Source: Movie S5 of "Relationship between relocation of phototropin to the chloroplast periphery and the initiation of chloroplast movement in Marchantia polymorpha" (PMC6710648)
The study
The authors compare cells of 0-day-old gemmae (just taken from the gemma cup) and 1-day-old gemmalings (after 24 h on agar), looking at chloroplast behaviour and at where the blue-light receptor kinase phototropin sits in the cell.

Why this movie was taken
It belongs to a set of six time-lapse recordings covering both ages under three conditions: weak blue light at 22°C, strong blue light at 22°C, and weak blue light at 5°C. File order suggests a 1-day-old gemmaling under strong blue light (10 W/m2) at 22°C, but age, intensity and temperature are not printed, so this is unsure. Plants are probably wild-type Tak-1, held still in hydrogel. Single-panel greyscale transmitted-light view with red observation light; no fluorescent marker. The white circle marks the area irradiated by the blue-light microbeam. The white bar is unlabelled; it is 10 µm in the matching figure. 90 frames; frame interval not given.

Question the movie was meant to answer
Do chloroplasts in and around the irradiated circle change position over time, and if so, how?

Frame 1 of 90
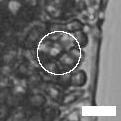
A living cell at the margin of a *Marchantia* plantlet holds its chloroplasts in a thin layer of cytoplasm pressed against the wall by the vacuole. *Marchantia* has a single phototropin gene (PMC12812097), so one blue-light receptor kinase must both draw these organelles into weak light, to capture photons, and drive them out of strong light, to limit photodamage. Chloroplast movement there also depends on actin, although the short filaments that move chloroplasts in *Arabidopsis*, ferns and mosses have not been detected in this liverwort (PMC5045877). A blue microbeam about 13 µm wide (if the bar is 10 µm) lights only part of the cell, testing whether chloroplasts enter or leave it.

At the start, chloroplasts occupy most of the target as crowded or overlapping dark bodies with paler centres, probably starch or lensing; pale areas cover only about a quarter of it. Rounded neighbours about 4–5 µm across sit at its outer side and just below it, bordering a pale strip along the outer wall that offers room to move. No response can be judged from one frame. If the beam is strong and the cell competent, chloroplasts should withdraw; if weak, they should gather. Competence is not certain: relocation is reported once phototropin gathers around the chloroplasts and declines in the cytosol (PMC9802274), and the liverwort needs much more blue light for avoidance than vascular plants do (PMC4853393).

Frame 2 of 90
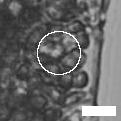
The chloroplasts have not yet mounted a detectable response. Those at the outer side of the irradiated area and the rounded one just below it sit about 0.5 µm further outward, but the cell's outer wall has moved by a similar amount, so the whole plant drifted under the fixed beam. Relative to the wall and to each other, the chloroplasts have held their places, and the chloroplast-free strip is about as wide as before. From here, movement has to be judged against the wall and neighbouring chloroplasts rather than the circle alone.

Inside the target the chloroplasts remain crowded. Their paler centres look different, but a small focus change could explain that as well as tilting or sliding. A quiet start fits either light intensity: in other plants, activated phototropin must first signal to the actin that moves chloroplasts, which usually takes minutes. The unknown frame interval leaves the length of any lag here open.

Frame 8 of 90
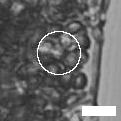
The chloroplasts are beginning to shift, but they have not cleared the beam. The outer wall has barely moved since the last note, so these small displacements belong to the organelles rather than to drift. The chloroplast straddling the outer edge of the target bulges roughly 0.6–0.9 µm further toward the wall and its neighbour above about 0.2 µm, while the rounded one below retreats by about 0.3 µm and looks narrower, perhaps because it is turning. Neighbours moving in different directions suggest local jostling rather than coordinated flight.

Inside the target, the pale areas gradually regroup and a small crescent persists near the lower edge, as if stacked chloroplasts were sliding or tilting; the area they cover stays near 30% of the target. A slight focus change could contribute because texture also changes outside the beam. *Marchantia* chloroplasts are known to wander randomly under red observation light alone (PMC10321007), which would look much like this, so phototropin need not be involved yet. Neither avoidance nor accumulation is established.

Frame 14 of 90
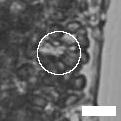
The chloroplasts inside the beam are rearranging so that separate gaps run together, but they are not yet uncovering more of it. The pale areas have joined into a band from the inner side of the target to its centre, with dark chloroplast material above and below, while the total pale area stays slightly over a quarter of the target. Some of what I read as paler chloroplast centres may therefore be thinly covered cytoplasm or vacuole. Just above the band, a small dark-rimmed body with a bright centre becomes distinct over the last few frames, perhaps a chloroplast tilting edge-on or emerging from a stack.

With the outer wall still, the chloroplast at the outer edge bulges about 0.2–0.5 µm further toward it, while those above and below it draw back by a similar small amount, widening the space between the lower two. Parting chloroplasts are what early avoidance would look like, but sliding, tilting or refocusing of a stack would also merge the gaps. Many dark bodies remain in the beam, so clearance is not shown.

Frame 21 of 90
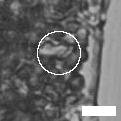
The chloroplasts on either side of the central gap are shifting so that it reaches further toward the outer wall, although the beam as a whole is barely clearer. The pale band lengthens by about 1–2 µm while its inner end stays put, and its edges become sharper; at the same time a separate pale spot near the outer rim darkens, so part of the change is a trade of places. The total pale area rises only from about 27% to 29% of the target, within the scatter of earlier frames. Fine oblique lines cross the newly opened end, perhaps thin chloroplast margins or cytoplasmic strands. The small dark-rimmed body above the band flattens into a wavy streak, so it was probably a chloroplast edge seen obliquely rather than a separate organelle emerging.

The stepwise growth is hard to blame on focus alone and could be the start of avoidance, but ordinary sliding within a crowded layer explains it as well. Chloroplasts still fill the target's lower part and rim, and none can be followed out. At the outer edge, the earlier bulge has receded about 0.3–0.8 µm, so it was not sustained flight toward the wall. The rounded chloroplast just below slips about 0.5 µm inward without clearly entering the beam.

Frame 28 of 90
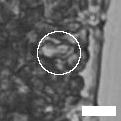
The chloroplast at the outer edge of the beam swells or turns outward, but its escape from the light is only a possibility. Its lower flank advances about 0.6–1 µm into the clear strip while the outer wall stays put. In the very last frame, and not in the one before, a second pale patch appears just inside the beam behind it. An organelle that slid outward could uncover thin cytoplasm or vacuole in this way, but a patch that arrives in a single frame fits rotation, tilt or a passing gap at least as well, and this margin has reversed before.

The first gap is reshaping more than growing. Its inner part widens downward, yet its inner tip draws back by up to 1 µm, so chloroplast material may be encroaching there. The lower part of the target stays crowded, and the rounded chloroplast below still does not enter. The pale area reaches about a third of the target, a slight gain that depends partly on the new patch. Avoidance remains possible, but the beam is far from cleared.

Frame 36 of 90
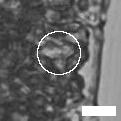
The chloroplasts are still rearranging within the beam rather than leaving it, and the outward escape I considered at the outer edge has not held. The second pale patch behind that chloroplast is covered again by the next frame as dark, streaked material replaces it. Its lower flank then gives back about 1 µm of its advance while the outer wall stays put. The earlier move was probably a rotation or temporary bulge.

The main gap lasts longer. The fine lines crossing its outer half fade, and the dark bridge to the small pale patch below thins, leaving a rough T-shaped clearing between chloroplast material on either side. Chloroplasts may be parting toward the rim here, but overlap or tilt could give the same picture, and the total pale area holds at about a third of the target. The rim stays occupied and the rounded chloroplast below remains outside. The cell shows no accumulation, and a stable central gap without net exit is only weak evidence for avoidance.

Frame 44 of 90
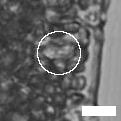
A rounded chloroplast lobe appears at the lower outer rim of the beam, either sliding partly out of the light or rising into view from beneath. Over two to three frames it fills the notch beside the beam, extending about 1–1.4 µm toward the wall and largely staying there while the wall holds still. A pale patch opens just inside the beam behind it, then partly dims. This outward shift fits local avoidance, but chloroplast outlines sharpen across the tissue in the same frames, so a focus change probably helped reveal the lobe, and turning edge-on would look similar.

The rounded chloroplast below gains a clear rim and pale interior at the same moment, with cytoplasm or vacuole showing as clefts above and beneath it. It still does not enter the light. Inside, the central opening persists without clear growth, at about a third of the target, and a dark bridge again separates it from the patch below, so the T-shaped clearing did not last. Any avoidance remains partial, with the rim still occupied.

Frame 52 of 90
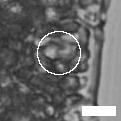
The chloroplast lobe at the lower outer rim keeps shifting away from the beam, but the opening inside it is partly closing, so net clearance does not advance. The lobe moves roughly another 0.5–1 µm toward the stationary wall and its interior pales, as if a chloroplast were also turning or thinning. That it has held and extended its advance makes real outward movement more plausible there; whether the blue light directs it cannot be told, because its neighbours do not move with it. The pale streak behind it lengthens briefly, then fades, so the space it left may be refilled or overlain.

In the centre, a dusky strip divides the opening: its inner part becomes compact and bright, its outer part dims, and the patch below shrinks. Chloroplast margins are probably sliding or tilting back over thin cytoplasm.

Below the beam, a dark curved margin strengthens while the outer ring pales, so my single rounded chloroplast was probably two overlapping bodies. Neither clearly enters the light.

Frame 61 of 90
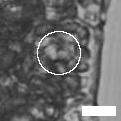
The chloroplasts along the outer side of the beam become easier to tell apart as a partial collar, but they hardly move further from it. The outer file resolves into three rounded bodies separated by notches. Its middle member rounds up and darkens, gaining at most 0.2 µm toward the stationary wall, while the lower lobe keeps its earlier advance. The upper member has stood there since the start, so the collar is mostly a standing arrangement and adds little to the case for avoidance. More chloroplast outlines appear just above the beam, but none can be traced out of it, and a focus change may have revealed them, since texture also changes far away.

Inside, clearance remains incomplete. The opening's inner half expands upward, its outer half brightens and then breaks up, and a dark strip still divides them. The lower patch becomes oblique and reaches toward the rim, suggesting that chloroplast margins are sliding or tilting.

The outer ring below the beam dissolves into a pale gap crossed by fine lines, so it was probably cytoplasm or vacuole rather than the second chloroplast I proposed.

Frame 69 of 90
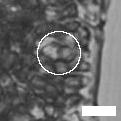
The chloroplasts redraw the opening in the beam with sharper limits, but they do not uncover more of it. The inner half brightens and gains sharp edges, and from about midway the blurred outer half condenses into a second compact window, while a pale crescent broadens along the upper inner rim. The dark strip between the windows narrows into a distinct bar joining curved bands above and below. These are probably chloroplast margins or thin overlaps, as though organelles were thinning or sliding apart over cytoplasm and vacuole. The total pale area stays at about a third of the target, so this is rearrangement in place, and a small focus change may add to the sharper edges.

The collar is not stable: its middle member loses its dark lower part, leaving a small dark patch about 1–2 µm nearer the upper body, so its rounding was probably a turn or tilt. The lower lobe edges about 0.4–0.5 µm further toward the wall, still the most durable outward shift. Just below the beam, a pale cleft with a dark edge extends inward and the chloroplast beneath looks flatter, with no clear entry into the light.

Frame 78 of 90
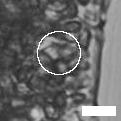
The chloroplasts are still partly parted inside the beam, but the clearing changes place rather than growing. The pale crescent at the upper inner rim widens and extends step by step as a narrow channel toward the outer rim, separating a darker cap of chloroplast material at the rim from the band below. Meanwhile the outer window dims and loses its edges, the inner one narrows, and the lower patch becomes smaller and brighter. Chloroplasts are probably sliding or tilting in the upper part while others cover the outer window; with the total pale area unchanged at about a third of the target, this exchange needs no directed avoidance. These compact pale areas are also near chloroplast size, so some could be chloroplast centres outlined by dark margins.

The lower outer lobe darkens but keeps its advance toward the stationary wall. Below the beam, the cleft vanishes within about two frames and the flat chloroplast loses its outline, while another dark-rimmed outline sharpens farther below; turning or a focus change could explain this. No chloroplast can be followed across the beam boundary.

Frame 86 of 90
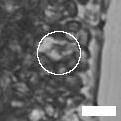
The chloroplasts now leave a larger, more continuous opening in the upper half of the beam, the widest so far. The pale crescent at the upper inner rim broadens, and the dark band below it thins stepwise until the crescent joins the inner window. The outer window redraws as a streak running into the same space, leaving a curved dark strand as a near-island. This merging makes it less likely that the inner window was a chloroplast centre, as I suggested; thinly covered cytoplasm or vacuole fits better. The pale area rises from about 33% to 37% of the target, a small gain made mainly by joining gaps that already existed. That is compatible with weak avoidance, but some unlit parts of the tissue have brightened as much, so it is not specific to the beam.

At the outer rim, the collar's middle member regains a dark, rounded edge about 0.5 µm nearer the stationary wall, though it has reversed before. Just below the beam, a dark body about 4–5 µm wide fills formerly pale space. It may be a chloroplast sliding or turning into view, but the lower beam darkens rather than empties, so its origin is unclear.

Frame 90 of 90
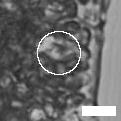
The chloroplasts end the recording parted around an opening in the upper half of the beam, without having cleared it. The opening keeps its place, and the pale areas around the dark strand connect more smoothly. The strand straightens into an oblique bar, perhaps a chloroplast edge-on or a thin cytoplasmic strand. Below it, the chloroplast margin becomes a continuous shallow V, while the lower half stays dark apart from one diffuse pale patch.

At the outer rim, the two upper collar members gain crisp, arched edges but barely advance toward the stationary wall, so a slight focus change or turning is likely. The dark body below the beam stays, trimmed by only about 0.3 µm before its upper outer part pales in the last two frames; it may still be a chloroplast that has turned or come into view.

Over the whole movie, pale area in the target rises only from roughly 30% to 37%, and one lobe at the lower rim ends about 2 µm nearer the wall. The cell shows no accumulation and no clear avoidance. No chloroplast could be tracked out, and the beam's contents changed no faster than unlit tissue, so undirected movement explains most of what is seen.

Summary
In plants generally, phototropin draws chloroplasts into weak blue light and drives them out of strong blue light, limiting photodamage. *Marchantia* uses a single phototropin gene (PMC12812097), and its chloroplast movement is known to need actin in the cold response (PMC5045877). Times are frame numbers because the interval is unknown; later work from the same laboratory took one image a minute for 90 minutes (PMC9802274), so 90 frames may be about an hour and a half.

The chloroplasts started crowded in the beam (frame 1), with pale gaps, probably thin cytoplasm or vacuole, over about a quarter to a third of it. The plant drifted about 0.4 µm once, at frame 2; afterwards the outer wall was still. By frames 14–21 the gaps had merged into a central band without adding area. An apparent outward escape around frame 28 lasted a moment and had reversed by 36. From about frame 38 a lobe at the lower outer rim advanced in steps toward the wall, ending about 2 µm further out. Chloroplasts repeatedly parted over and covered the centre until a continuous opening lay in the upper half (86–90), when pale area reached about 37% of the target. The lower half stayed dark throughout. Local rearrangement is well supported; directed avoidance is not.

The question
The chloroplasts in and around the circle do change position, but with little net result. Those inside slide, tilt and part, so the gaps change shape and finally join. At the outer rim, one lobe moves outward by about 2 µm, while the upper members hardly move and the rounded chloroplast below draws back from the wall. None clearly enters or leaves the beam.

The other movies of the set show what a response looks like over a similar number of frames. In one, chloroplasts gather around the circle; in two, they leave the lit area, which becomes mostly clear. Here the beam brightened no more than some unlit parts of the same tissue, whereas in those two it brightened beyond nearly all of the unlit tissue. So this cell shows at most weak, local avoidance, and the movie cannot show that blue light caused it. The dose alone does not settle what to expect: file order suggests strong light, but a beam of 10 W/m2 was used for accumulation and 100 W/m2 for avoidance in later work from this laboratory, on older gemmalings (PMC9802274).

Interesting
1. The cell may be too young to respond. The first three movies of the set show clear responses, while the last three, including this one, show little net movement, as two ages would. Relocation is reported when phototropin gathers around the chloroplasts and falls in the cytosol, while in 0-day gemma cells it lies at the plasma membrane and in the cytosol (PMC9802274). This could therefore be a 0-day gemma rather than the 1-day gemmaling the file order was taken to suggest. Confidence is moderate, because age is not printed. Imaging tagged phototropin in the same cell before the beam is switched on would test it.

2. The chloroplasts keep moving without going anywhere. *Marchantia* chloroplasts wander randomly under red light before any blue beam (PMC10321007), and those inside the beam changed no faster here than those outside. In the last movie of the set, which file order suggests was taken at 5°C, chloroplasts scarcely move. Baseline motility may therefore be present before light can steer it. Confidence is moderate; red-only recordings, actin inhibitors and phototropin mutants would separate the two.

3. The opening is one-sided, and it was from the start: the upper part of the target already held most of the pale area in frame 1. Chloroplasts in the lower half may be packed, anchored or in another layer. I am sure of the asymmetry, unsure of its cause. Confocal stacks of chlorophyll fluorescence would show it.

